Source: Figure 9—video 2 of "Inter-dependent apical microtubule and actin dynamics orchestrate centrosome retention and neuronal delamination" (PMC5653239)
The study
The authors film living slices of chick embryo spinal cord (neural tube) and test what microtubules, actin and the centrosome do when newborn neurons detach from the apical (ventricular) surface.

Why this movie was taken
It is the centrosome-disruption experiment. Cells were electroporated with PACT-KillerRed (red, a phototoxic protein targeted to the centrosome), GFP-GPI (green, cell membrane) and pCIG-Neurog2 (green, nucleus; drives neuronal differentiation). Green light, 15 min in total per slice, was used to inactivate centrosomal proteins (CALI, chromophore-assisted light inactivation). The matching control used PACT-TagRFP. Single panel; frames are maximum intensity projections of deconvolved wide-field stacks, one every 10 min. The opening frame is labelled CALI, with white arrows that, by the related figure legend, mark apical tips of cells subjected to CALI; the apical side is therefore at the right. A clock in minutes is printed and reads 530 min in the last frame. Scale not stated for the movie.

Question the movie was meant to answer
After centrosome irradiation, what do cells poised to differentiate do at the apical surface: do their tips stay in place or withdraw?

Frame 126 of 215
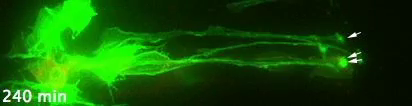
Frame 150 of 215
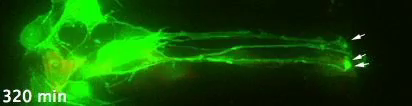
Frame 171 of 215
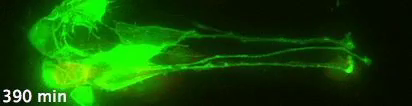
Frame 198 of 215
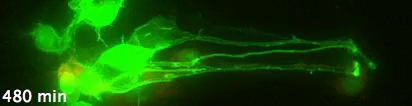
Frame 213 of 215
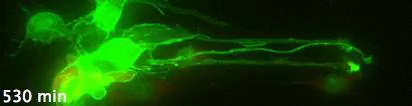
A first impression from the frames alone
One process appears continuous with a bulb beyond the surface for hours. Seen: from about 360-380 min a thin thread links the bulb to the apical ends, and the middle process runs into it, although the middle arrow had been placed on the lower bright patch. The upper and middle ends later converge on the same thread. Inference: the cell may have partly shed an apical fragment and failed to cut the last tether, or it may bear a long luminal protrusion. The bulb was present before irradiation, so CALI did not create it but might prevent its resolution. It also means the middle arrow may not mark the end of the middle process, which affects how its attachment is scored.

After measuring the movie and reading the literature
A stalked bulb seen before irradiation persists throughout
In one chick spinal cord slice, one cell process ends in a small knob that seems to stick out past its neighbours; the knob was there before the light treatment and is more likely an ordinary cell end seen on a curved or tilted surface than a failed cut, although depth data to prove this are missing.

Newborn neurons in the chick neural tube normally shed the tip of their apical process and withdraw, keeping the centrosome. The first reader saw one process run into a bulb beyond the other tips late in this centrosome-irradiation movie, and suggested a stalled cut or a luminal protrusion. The tests that would decide, depth data, a surface marker and membrane exchange, cannot be run on a projected movie. So what is established is one structure in one slice.

The structure is real but not late. Stalk and bulb are clear before irradiation and the bulb stays for about 9 h. Near 360-380 min the drawn arrows vanish and the view clears. In 4 of 4 arrow-free frames measured, the middle process leads visibly into the bulb. The reader was right that CALI did not create it.

Is it a tether? An abscission bridge should be narrow. In six frames the stalk shows no clear narrowing, but widths are near the resolution limit and the stalk is dimmer than the process, so a thin bridge is not excluded. In the paper's example the bridge is short and resolves in about 90 min to two hours. In the one control movie a transient tether to a shed particle disappears.

Does it lie beyond the surface? It is about 15 um past the arrowed tips at first and 4-6 um past the lower patch later. Those tips do not mark the whole surface: two unarrowed centrosomes lie up to 25 px further right, the authors bend their line towards them, and a rounded neighbour reaches further still. An ordinary end-foot on a tilted or curved surface therefore fits best, at about 55%. Against it, at equal threshold the bulb is never level with that neighbour: 17-21 px beyond in frames 25-31 and 3-6 px in frames 70-88. Also, no sharp labelled tip reaches it late, and 0 of 5 other movies show the same. A genuine protrusion remains a serious rival; long thin luminal ones are known here.

A stalled cut is less likely but open. The bulb has no KillerRed spot, and a red dot lies on the stalk axis about 16 um basal. If it is this cell's, its centrosome had moved away; if not, this cell may not have been a CALI target. Any effect of CALI on the bulb is untested.

For scoring, the middle arrow marks the crowded patch rather than the bulb, as the reader suspected. The process never withdraws, so 'attached' stands; only its status as irradiated is uncertain. Fig. 9C shows the bulb without comment.

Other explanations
1. Real luminal protrusion that shortens (about 28%). For: the bulb exceeds every other labelled cell early (6-7 um) and is never level at equal threshold; long luminal protrusions, 5.34 +/- 1.89 um, are reported in this tissue. Against: those are thin and filopodia-like, whereas this is about as wide as the process and ends in a bulb; projection alone could give the offset.

2. Shed-but-tethered apical particle, stalled abscission (about 12%). For: no centrosome signal in the bulb and a red dot on the stalk axis about 16 um basal; a dimmer stalk; shed particles and a transient tether in the 1 control movie. Against: no measurable constriction; bulb predates CALI; in the paper's example the centrosome stays within a few um of the particle and the sequence takes about 90 min to 2 h; the red dot may be another cell's.

3. Thread and bulb belong to a different cell crossing the middle process (about 4%). For: crowded tips in projection. Against: no other visible end of the middle process in frames 166-181.

4. Arrow or compression artefact (<1%): present without arrows, before and after.

The claim that CALI prevented resolution of the tether is untested: n=1, bulb pre-existing, and the cell may not carry KillerRed.

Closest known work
Nearest opened: PMC5653239 (the source). Same: process, bridge and terminal particle, with the centrosome moving basally. Differs: about 90 min to 2 h and a visible constriction, against about 9 h with none measurable.

PMC8995095 (opened): long thin luminal protrusions of 5.34 +/- 1.89 um on chick end-feet. Same tissue; no terminal bulb in the passages read.

PMC7252506 (opened): shedding of ciliary membrane at abscission and rebuilding of the cilium; no lasting tether in the passages read.

PMC13623376 (abstract only): CSF-contacting neurons end in a bulb in the central canal; similar shape, cell type not tested here.
PMC5945229 (abstract only): prospective neurons shrink the end-foot before withdrawing.

Left as new: only the persistence of one wide stalk with a bulb for about 9 h, meaning unknown.

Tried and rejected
- Late appearance of the tether at 360-380 min: rejected, visible from frame 5.
- 'Bulb level with the dividing neighbour': holds only with unequal thresholds; at equal threshold the bulb is 3-6 px beyond. Claim narrowed.
- Automated path tracing often jumped to the lower process, and its widths were scattered (2.0-5.4 px); replaced by guided paths.
- Automatic bulb positions around frames 94-157 are biased by drawn arrows and not used.
- KillerRed spot in the bulb: looked for, not found; the same measure finds 6 of 6 dots.
- Narrowing of the stalk: looked for in 6 frames, not found; resolution is limiting and the stalk is dimmer.
- Searches returned no report of a lasting bulb tether after centrosome damage.

